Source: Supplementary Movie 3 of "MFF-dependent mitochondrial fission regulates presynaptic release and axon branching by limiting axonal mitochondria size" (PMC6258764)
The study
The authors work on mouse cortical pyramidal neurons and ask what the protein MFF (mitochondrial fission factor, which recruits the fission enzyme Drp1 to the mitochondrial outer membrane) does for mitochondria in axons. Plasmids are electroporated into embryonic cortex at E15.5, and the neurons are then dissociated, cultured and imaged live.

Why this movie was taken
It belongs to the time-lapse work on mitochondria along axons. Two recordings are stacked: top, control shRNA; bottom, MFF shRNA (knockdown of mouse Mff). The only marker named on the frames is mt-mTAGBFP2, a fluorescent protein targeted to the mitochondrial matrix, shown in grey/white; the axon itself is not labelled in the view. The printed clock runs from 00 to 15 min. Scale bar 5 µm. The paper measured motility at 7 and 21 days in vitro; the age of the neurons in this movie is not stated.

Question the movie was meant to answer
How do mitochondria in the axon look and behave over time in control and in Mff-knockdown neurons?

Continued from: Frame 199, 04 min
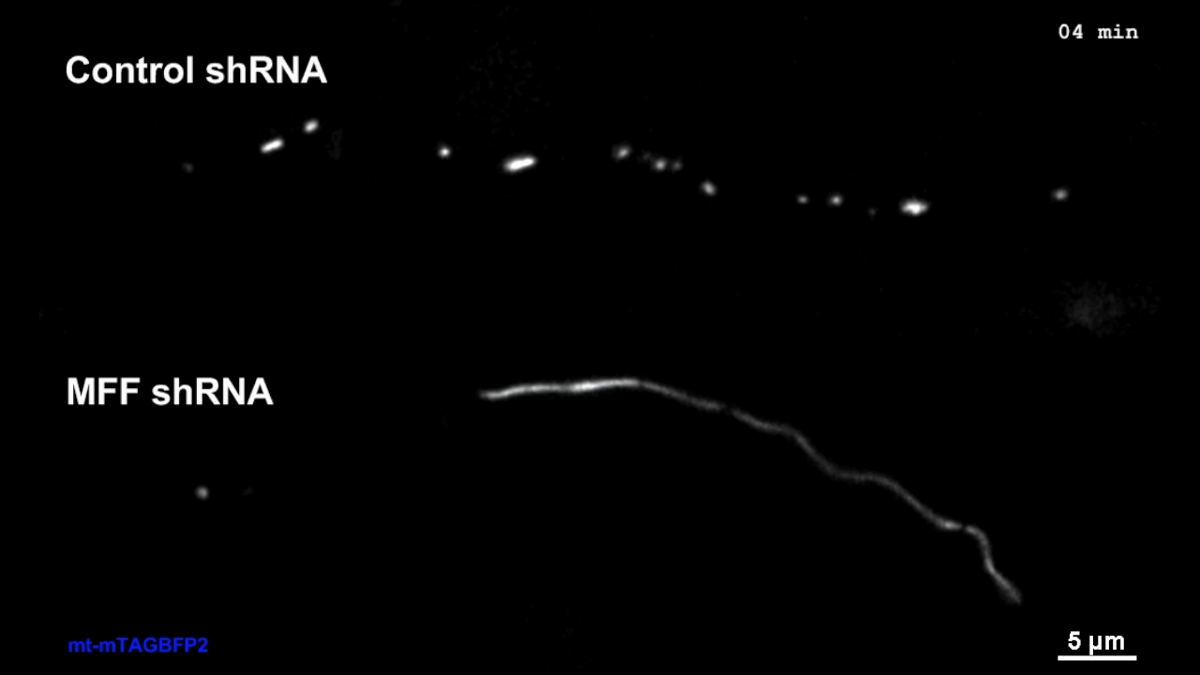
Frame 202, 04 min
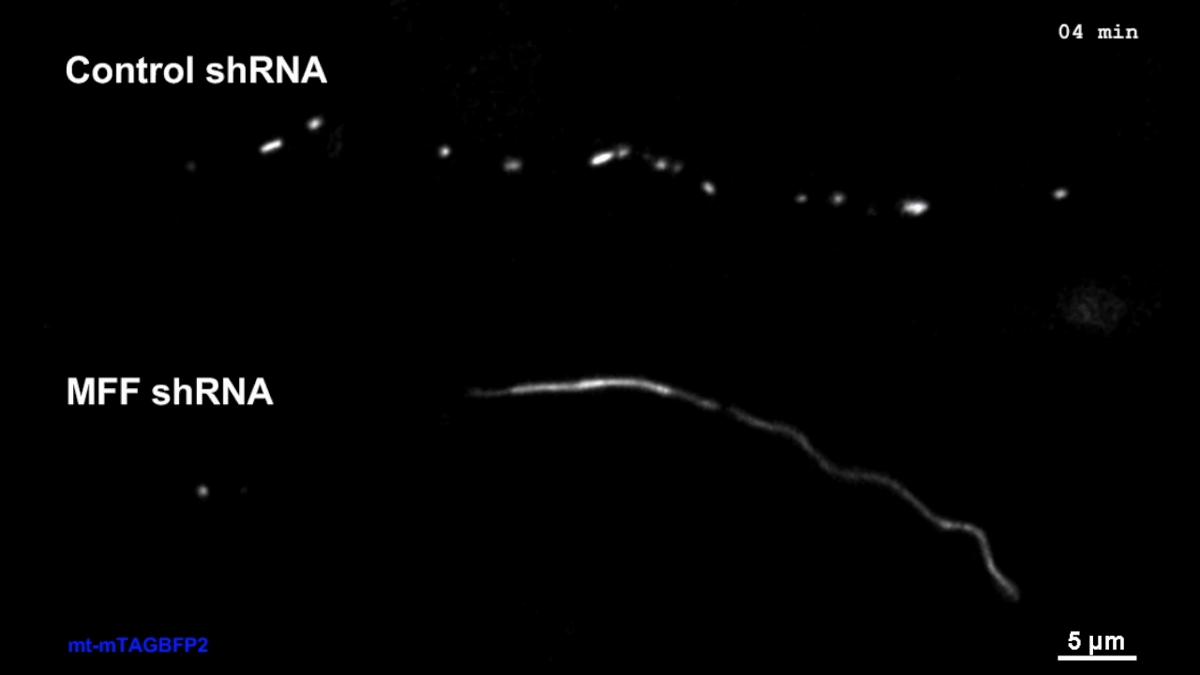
In the MFF-knockdown axon, the ~11 µm mitochondrion keeps sliding along the first tubule without evident matrix mixing. Its rear and front both advance about 2 µm, so the bright overlap shifts as a block about 10 µm long and uncovers a dim stretch of tubule behind it. A block that moves at constant length fits two separate organelles passing. The lack of evening out of the marker is weaker evidence, because fused matrices took minutes to mix in a companion recording of a knockdown axon. The tubule's near end lies about 1 µm farther back than just before the two met, roughly where it was at the start, and its far end draws back slightly, so the tubule is probably pulled the opposite way, by other motors or by drag.

The ~6 µm mitochondrion edges inward and the dip separating it from its long neighbour disappears. They now touch or overlap slightly; whether they fuse cannot be told.

In the control axon, the travelling mitochondrion leaves its docked partner, which stays put at its earlier faint brightness, and runs about 5 µm to the next. Their pairing was therefore overlap, not lasting fusion.

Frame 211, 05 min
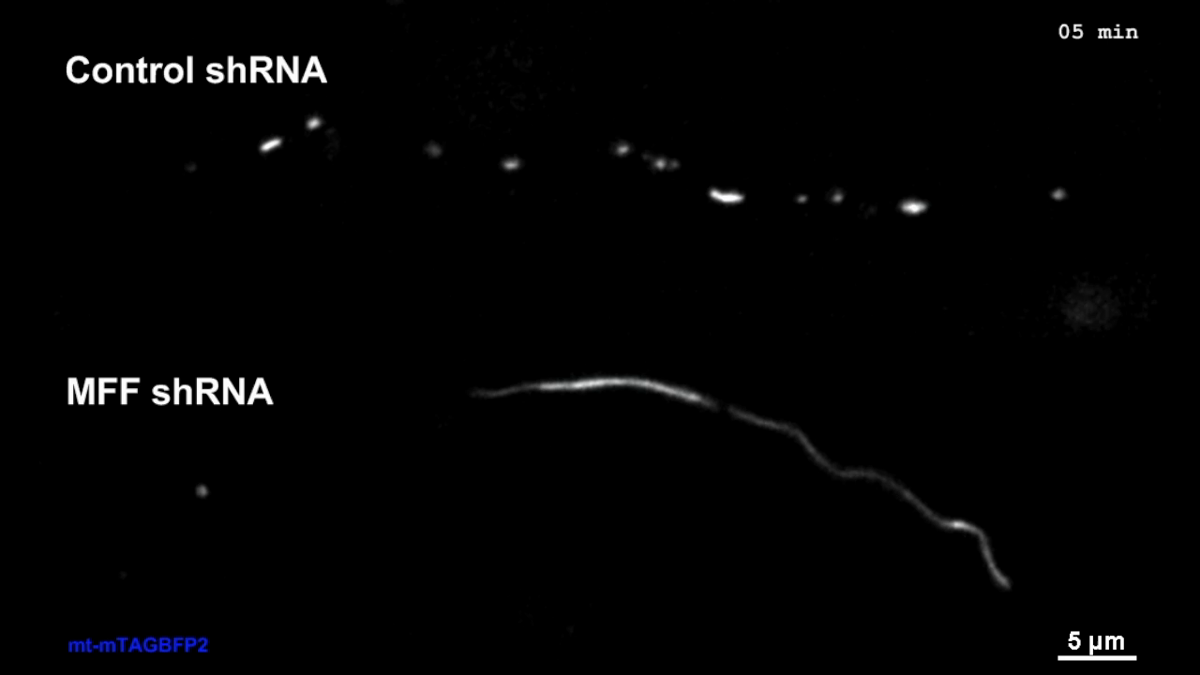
In the MFF-knockdown axon, two elongated mitochondria now slide over each other end to end. The ~6 µm one shifts nearly 1 µm inward early in the interval, and a bright stretch 1–2 µm long appears where it meets its long neighbour. Two stacked matrices would look this way; end-to-end fusion alone would not concentrate the marker there.

The ~11 µm mitochondrion advances about 2 µm along the first tubule, mostly early, leaving its front about 1 µm short of the tubule's far end. Both remain distinguishable. The tubule's near end moves about 1 µm and returns, as if opposing pulls balance. The very faint speck disappears; another appears about 7 µm beyond the dot, too weakly to call it the same organelle.

In the control axon, the travelling mitochondrion passes several docked ones in two bursts of 3–4 µm, then slows sharply at another. Together they form a curved rod about 2 µm long, so far compatible with overlap or fusion.

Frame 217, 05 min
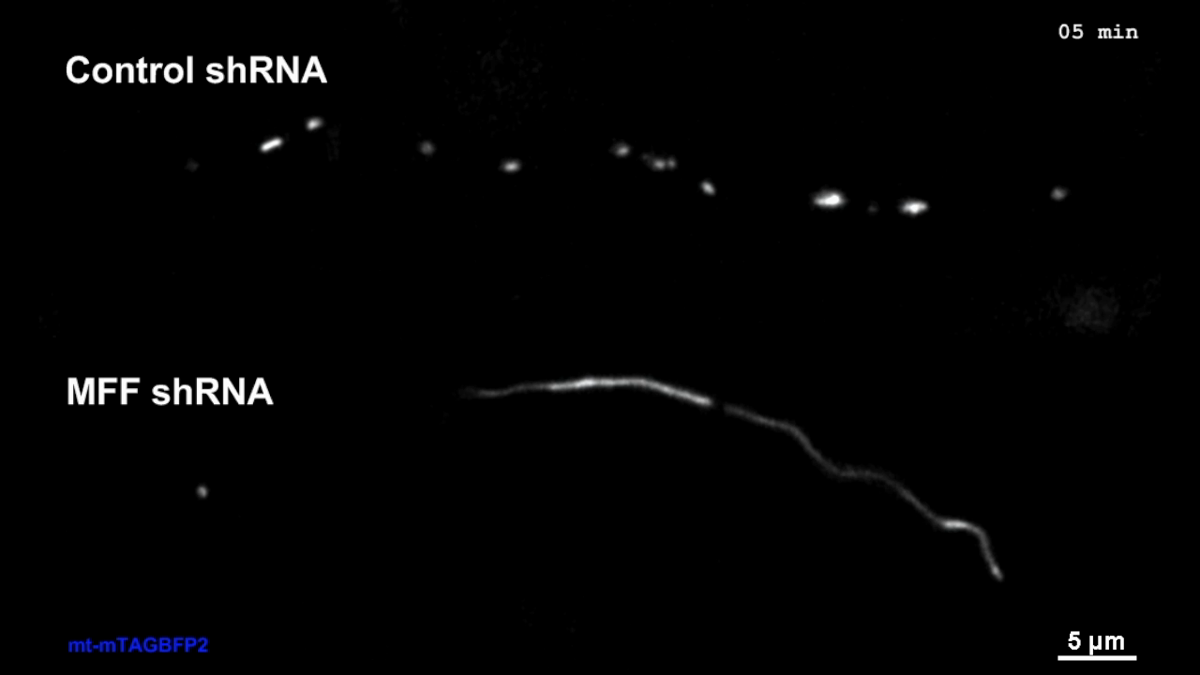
In the control axon, the travelling mitochondrion's last encounter proves to be overlap rather than lasting fusion. The curved rod comes apart: the docked organelle stays behind as a small spot, and the traveller runs about 3 µm in each half of the interval. It then overlies the next docked mitochondrion, forming a bright body about 2 µm long. A small organelle that lay about 2 µm short of this meeting point is no longer visible. It may have been swept along, fused with the traveller or left focus; the matrix marker cannot separate these.

In the MFF-knockdown axon, long mitochondria continue their slow counter-sliding. The ~11 µm organelle creeps about half a micron forward, bringing its front level with the first tubule's far end, while the tubule and its long neighbour shift about as far the other way. The ~6 µm mitochondrion slides about 0.8 µm inward, lengthening its overlap with that neighbour. The dot holds still, arguing against stage drift, so opposing motors or mechanical drag between organelles probably drive this.

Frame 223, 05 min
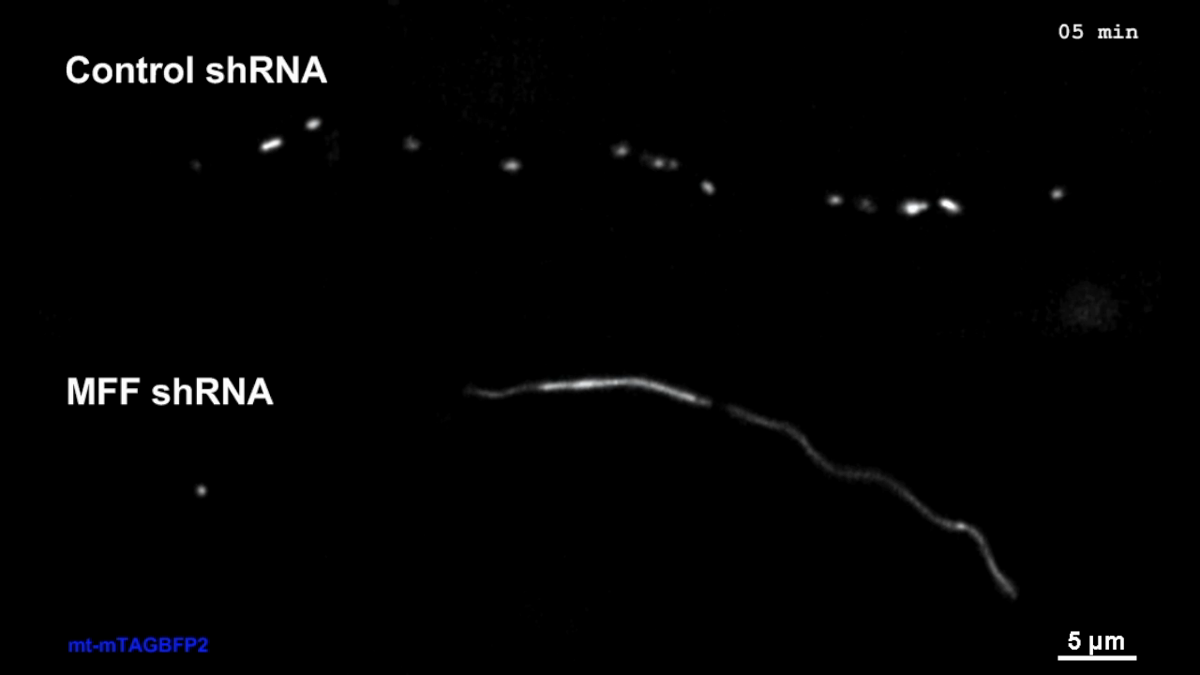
In the MFF-knockdown axon, both long mitochondrial pairs now slide the other way, showing that they remained separate organelles. The ~6 µm mitochondrion reverses and moves about 1.5 µm outward, mostly early, while its bright overlap with the long neighbour shrinks from about 2 µm to a small spot. Lasting fusion would not let the overlap disappear like this. The ~11 µm organelle backs up nearly 1 µm late in the interval, exposing a dim tip of the first tubule beyond its front. The tubule's near end moves about 1 µm forward and returns. Such short reversals suit competing kinesin and dynein, though elastic recoil could contribute.

In the control axon, the travelling mitochondrion leaves its docked partner as a small spot, crosses a very faint organelle and passes a bright docked one. It covers 7–8 µm, faster in the second half. The faint organelle's site is several times brighter after the crossing. The gain roughly equals the signal of the small organelle that vanished at the previous meeting, about 4 µm back, so the traveller probably dragged that one along and dropped it here; refocusing of what was already there is possible. The other organelles keep their places. Another faint mitochondrion wavers, ending about 1 µm back; most others stay docked.

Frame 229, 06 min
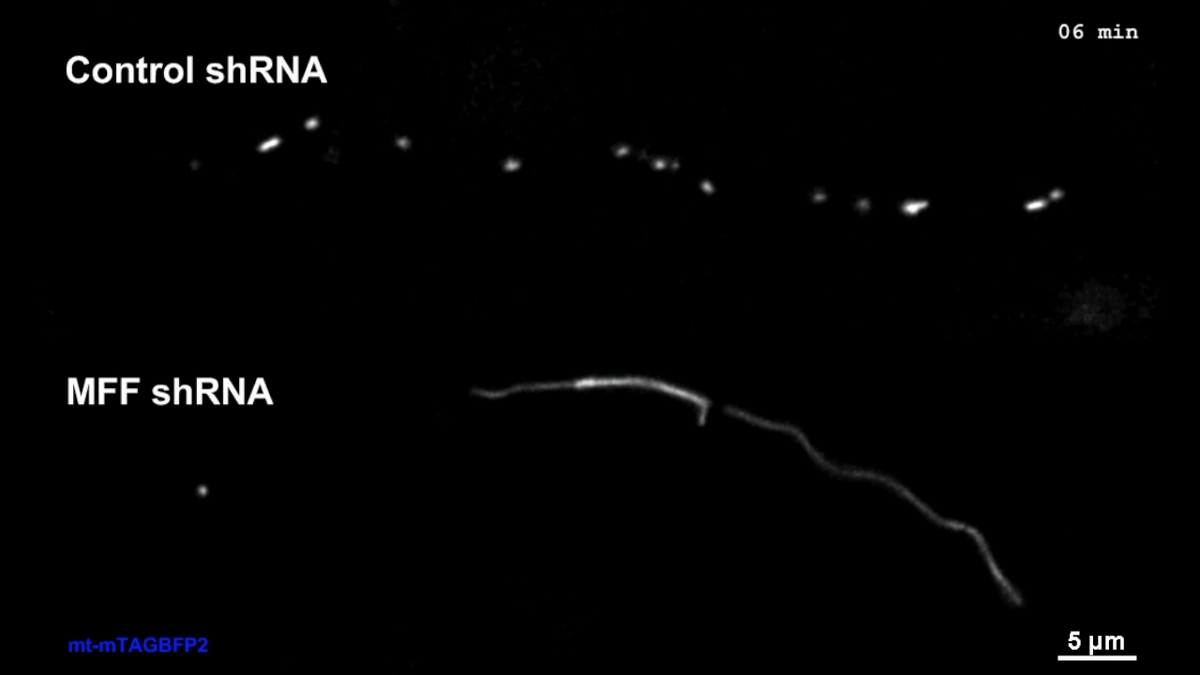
In the MFF-knockdown axon, the ~11 µm mitochondrion resumes forward movement and its front probably turns into a side path. The rear edge of its bright overlap with the first tubule advances about 2 µm, mostly late. Over the same late phase, a process just over 1 µm long appears at the tubule's far end, sharply angled to the axon's course. These amounts roughly match a mitochondrion sliding on at constant length. Motors could be steering it along microtubules into an axon branch. With the axon unlabelled, a tip buckling off course, or another mitochondrion arriving there, remains possible.

The ~6 µm organelle moves about 0.7 µm further outward, also late, and its bright overlap with the long neighbour nearly disappears, again as two separate matrices would behave.

In the control axon, the travelling mitochondrion runs about 5.5 µm, faster in the second half, to reach another docked one. In its wake, one organelle that it had overlain and left in place now jumps about 1 µm the opposite way early, then holds. A faint mitochondrion that had wavered makes a similar early step in the same direction, then pauses. Transport here is therefore bidirectional, and docked organelles can be released briefly.

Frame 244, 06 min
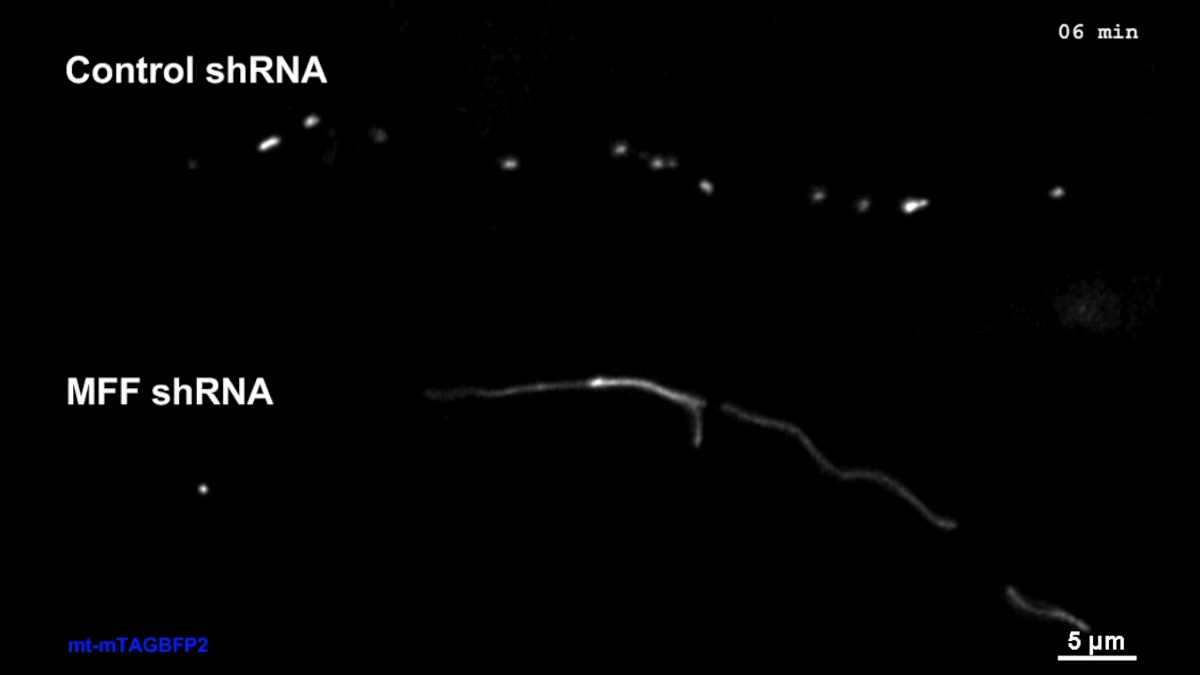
Transport finally separates the ~6 µm mitochondrion from its long neighbour in the MFF-knockdown axon, again without fission. A narrow gap opens early; after a near pause, a late burst carries it about 4 µm outward. It stays close to its original length, leaving a gap of over 5 µm.

The matrix in the probable branch extends and then partly slips back. The side process lengthens by almost 2 µm within about 20 s, while the rear edge of the bright overlap follows by only half a micron. The process then shortens by roughly 0.7 µm just as the first tubule's near end slides about 3 µm backward; the rear edge still creeps forward. The early advance suits the ~11 µm mitochondrion entering a branch front first. The shared backward slip hints instead that the tip is linked to the first tubule, or belongs to it. The overlap also fades toward the turn, as if one organelle is withdrawing from beside the other.

In the control axon, the traveller overlies its docked partner, leaves it in place and exits the field. The small mitochondrion that had stepped the opposite way moves about 1.7 µm further, mostly late. Its dimming probably reflects defocus.

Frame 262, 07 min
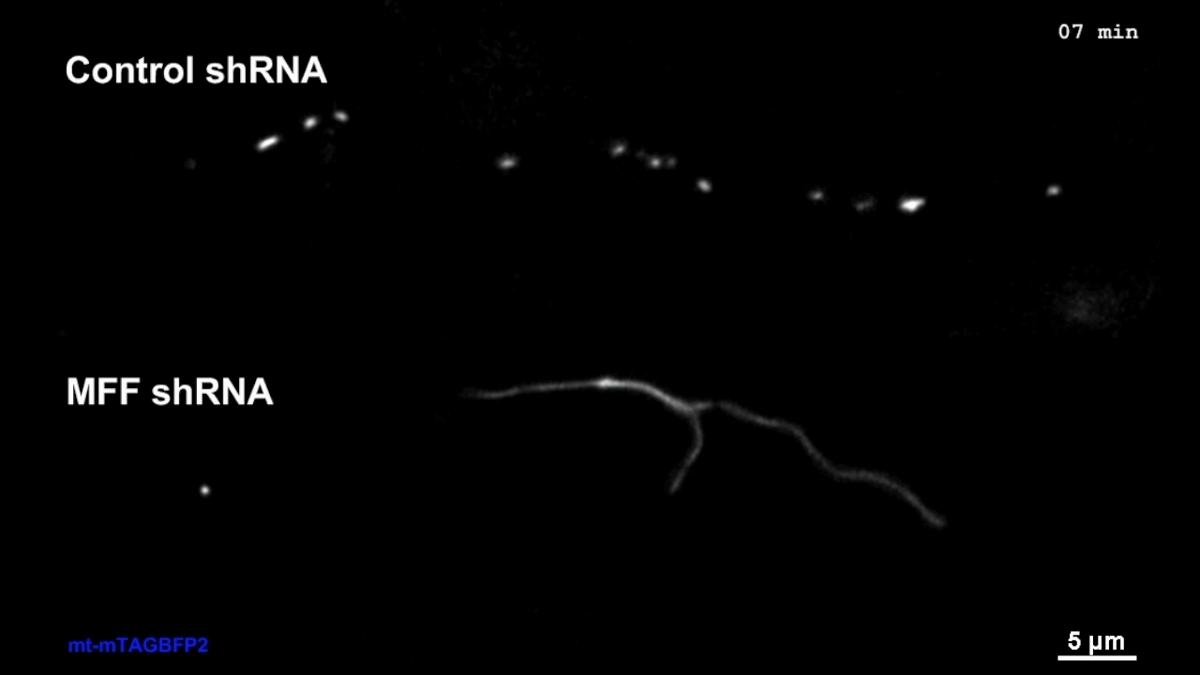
In the MFF-knockdown axon, motors draw a very long mitochondrion around the turn into the probable branch. The side process lengthens by about 3 µm, and the near end of the first tubule advances about 2.5 µm. The two ends move in step: a fast early advance, a partial slip back with wavering, then a late advance. The rear edge of the bright overlap shifts less than 1 µm. This coupling suggests that the organelle entering is the first tubule itself, about 20 µm long, rather than the ~11 µm traveller I named; two mechanically linked or fused mitochondria remain possible. A short stub still continues straight past the turn, and the long neighbour creeps nearly 1 µm inward toward it, mostly closing their gap. The ~6 µm mitochondrion leaves the field early, travelling outward.

In the control axon, the small mitochondrion pauses, then runs about 2 µm in a burst, stopping some 2 µm short of a docked one. It sharpens and brightens as it moves, supporting earlier defocus. Other control mitochondria remain docked.

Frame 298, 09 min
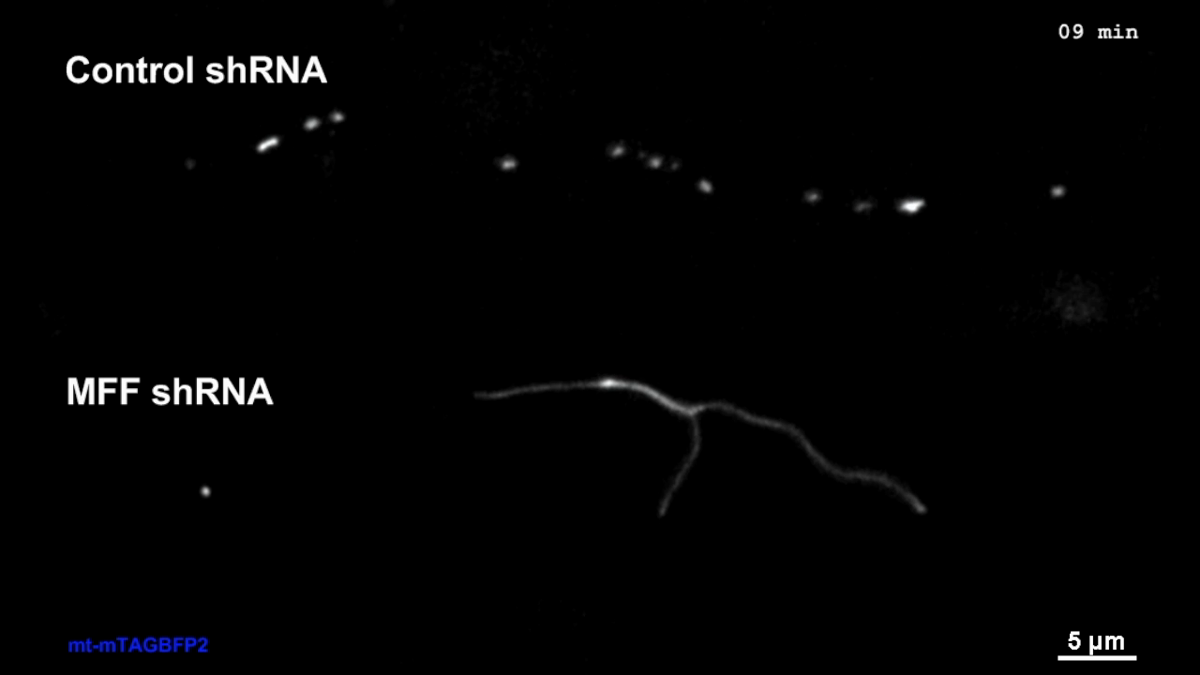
In the MFF-knockdown axon, the matrix tubule entering the probable branch moves as a unit at first, then its two ends part company. Early on, the near end and the branch tip both advance about 3 µm. The tip then slips back almost 2 µm in about 10 s and holds, while the near end stays forward a little longer before sliding about 3 µm back over the next minute or two. The rear edge of the bright overlap barely shifts throughout. If this is one ~20 µm organelle, its length changes by about 3 µm, as motors pulling unevenly might stretch or slacken a long tubule. Alternatively, the two ends belong to different mitochondria that drag on each other, so my argument for a single organelle is weaker.

The long neighbour slides roughly 1.5 µm inward, mostly in the later phase when the near end also retreats, and its tip closes the gap to the stub at the turn. They now touch or overlap; fusion cannot be judged.

Control mitochondria stay docked, shifting less than half a micron. The small one that moved earlier has settled, which shows that pauses can follow bursts.

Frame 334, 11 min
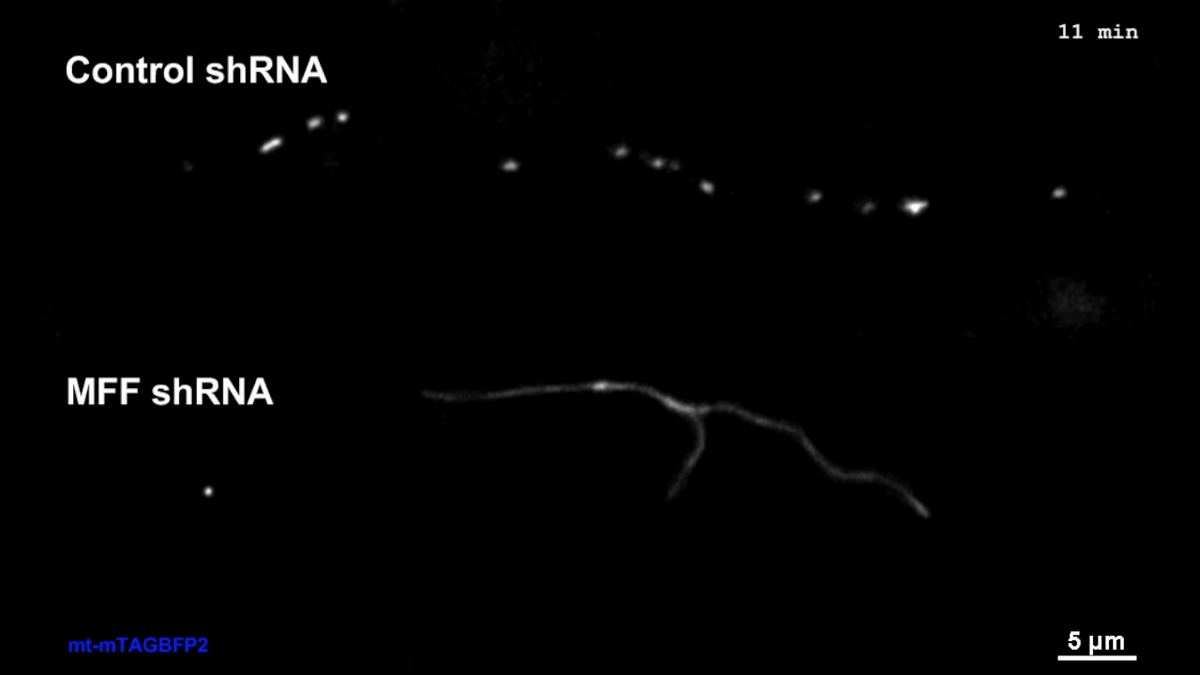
In the MFF-knockdown axon, opposing motors or elastic recoil pull the long tubule back out of the probable branch, and then it partly re-enters. After a brief pause, the branch tip retreats nearly 3 µm while the near end slides about 3.5 µm the same way. This restores support for a single ~20 µm organelle, weakened in my last note. The tip then re-extends almost 2 µm while the near end stays back, so the tubule has probably stretched or lost slack.

The bright overlap shortens early from about 6 to 3 µm, its rear edge moving toward the turn, as a separate mitochondrion shifting forward would look. A bright spot stays behind, moving under 1 µm; it may be a small docked organelle or a local thickening. The long neighbour holds its place, and a faint dip briefly reappears near its contact with the stub, giving no support for fusion there.

Control mitochondria stay docked and short, with no clear transport or division.

